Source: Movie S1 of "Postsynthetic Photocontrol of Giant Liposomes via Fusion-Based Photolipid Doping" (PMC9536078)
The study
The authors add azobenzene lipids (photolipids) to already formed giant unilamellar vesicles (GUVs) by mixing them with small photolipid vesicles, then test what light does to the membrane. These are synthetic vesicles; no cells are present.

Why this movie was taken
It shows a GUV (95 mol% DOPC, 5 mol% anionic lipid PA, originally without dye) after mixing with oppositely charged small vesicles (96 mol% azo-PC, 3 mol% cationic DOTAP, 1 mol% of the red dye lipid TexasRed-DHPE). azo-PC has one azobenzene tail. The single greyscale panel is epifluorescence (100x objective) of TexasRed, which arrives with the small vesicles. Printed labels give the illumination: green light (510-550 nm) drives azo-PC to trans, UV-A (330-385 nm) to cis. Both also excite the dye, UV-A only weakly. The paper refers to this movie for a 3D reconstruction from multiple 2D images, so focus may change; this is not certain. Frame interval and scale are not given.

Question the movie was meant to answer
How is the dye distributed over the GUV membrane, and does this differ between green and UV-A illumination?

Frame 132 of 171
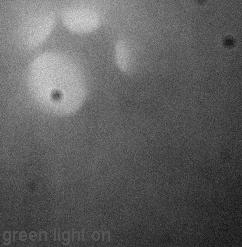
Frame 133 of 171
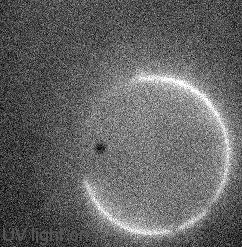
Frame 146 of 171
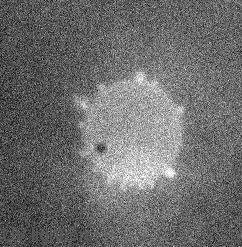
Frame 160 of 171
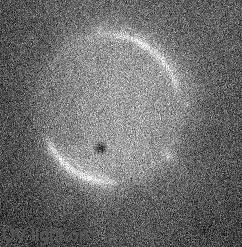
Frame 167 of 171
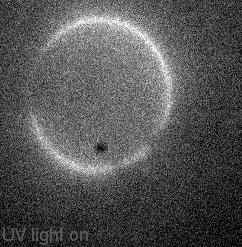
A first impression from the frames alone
Broad sharp polar patch may be a flattened contact zone that formed between exposures. Seen: a dye-filled patch roughly two thirds of the vesicle width is sharp at both its centre and border at 141-156. A cap that wide on a sphere would be deep enough for centre and edge to differ in focus, unlike the smaller discs at 49 and 132. Inference: the pole may have flattened, for example by adhering to the glass. Known: trans-to-cis switching enlarges azo-PC membranes, and slack membrane can spread on a surface. If so, this patch is not simply a larger phase domain, and the notes' discs-versus-single-patch comparison loses a main support. Drift past the fixed dark spot argues against pinning unless the stage moved.

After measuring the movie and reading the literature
A possibly flattened vesicle underside under ultraviolet light
In one synthetic vesicle, seen in one of two ultraviolet exposures, one end shows a single broad bright disc with a sharp beaded rim; brightness tests lean only slightly towards a flattened end, and nothing shows that it stuck to the glass or when it formed.

The decisive tests are missing: there is no side view, no focus position and no interference image, so adhesion and timing cannot be tested from this movie. The evidence is one vesicle, in one of two ultraviolet exposures; the other never brought this plane into focus.

The patch itself is real. As focus leaves the mid-plane, the outline blurs and one broad disc with a scalloped, beaded rim sharpens. It stays from frame 139 to 157 and goes in reverse order when focus returns. Its radius is 54-57 pixels against 75-76 for the vesicle, about twice that of the green-light disc at frames 47-49.

Is it flat? The interior is almost featureless, so the first reader's 'sharp at its centre' cannot be read. I tested brightness instead: a steep cap should brighten at its edge, a flat disc should not. In the improved model, sharp-rimmed caps were at least 38% brighter at the edge and flat discs at most 19%. After correcting the uneven background, the patch was 8% brighter in its first half and 20% in its second. Of 16 sector readings, taken from one patch in two halves, nine looked flat, four looked curved and three lay between. Without that correction the count was eight to seven and the second-half median rose to 30%. Two sectors in the bright lower zone were strongly cap-like throughout. This leans only slightly to a flattened pole; a larger domain on a round pole remains a serious rival.

Did it adhere? Untested. The patch drifts much as the vesicle does in other segments, without rotating, so it slides or the stage moves. The vesicles were deliberately sedimented, and gravity flattening that hides in projected images is noted for azo-PC vesicles in PMC10625111, the nearest paper opened. Supported bilayers from related small vesicles on clean glass keep adhesion plausible.

Did it form between exposures? Unknown. Frames 132 and 133 are separated by a cut. The discs in green light look tilted around a rounder pole, which is only suggestive.

Does it undo the paper's comparison? No. The paper uses a 3D reconstruction and shows the two-domain view in Fig. 3A, not this patch. By my arithmetic, treating the patch as a disc rather than a cap changes its share of the surface from about 15% to 13%.

So the image is confirmed, flattening is only weakly favoured, adhesion, cause and timing are untested, and the damage claimed to the paper is not supported. What is left as new is a single picture of a broad polar patch with a beaded rim; buds, folds or stuck small vesicles all fit the beads.

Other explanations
(a) Larger domain on a still spherical pole: probability 0.4. For: the paper reports merging under UV; 4 of 16 corrected and 7 of 16 uncorrected sector readings are cap-like. Against: low median edge/centre with a mostly sharp rim.
(b) Gravity flattening without adhesion: 0.3, inside the 0.55. For: vesicles were deliberately sedimented; gravity flattening hidden in projected images is noted for azo-PC vesicles in PMC10625111. Against: no density or side-view data.
(c) Adhesion to glass: 0.25, inside the 0.55. For: the same lab forms supported bilayers from dazo-PC small vesicles on clean glass. Against pinning: the patch drifts (-1.37, -1.61 px/frame, weak final match 0.76) much as in the other segments (-0.8 to -1.6, -0.9 to -1.5), and best rim match needs only -1 to -2 deg rotation. Stage drift would reconcile this, so drift does not decide.
(d) Splice or noise: <0.05. There is a cut at 132/133, but the patch appears and disappears through continuous focus change.

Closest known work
Nearest: PMC10625111 (opened, keyword passages): azo-PC vesicles grow and bud under UV; a vesicle round in projection may be gravity-flattened. Same: lipid, light, sedimentation, gained area (up to about 25%, abstract). Left as new: only an in-focus image of one broad beaded polar patch in a phase-separated, fusion-doped vesicle.
PMC12550850 (opened, passages): weakly adhered vesicles form truncated spheres and discs. Same: geometry. Differs: osmotic.
PMC6096984 (opened, passages): light-driven area increase and budding with F-azo; notes cationic azobenzenes promote adhesion to glass. Differs: soluble switch.
PMC11187966 (abstract only): UV-gained area lets photolipid vesicles engulf condensates. Differs: droplet, not glass.
PMC3708946 (abstract only): sedimenting deformable charged vesicles.

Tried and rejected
Constant radius as proof of flatness: a held focus gives the same. Drift as a pinning test: same drift in other segments, background spots too faint or at the image edge to separate stage drift from flow. Equatorial radius: expected change about 2%, fitted radii vary 74.1-76.4 px with focus. Green discs as curved control: too small (19 deg). Stretched background for glass texture: nothing usable. First optical model was noisy and partly overlapping; replaced by a check. Otsu sizes of a check inflated; replaced by a check.

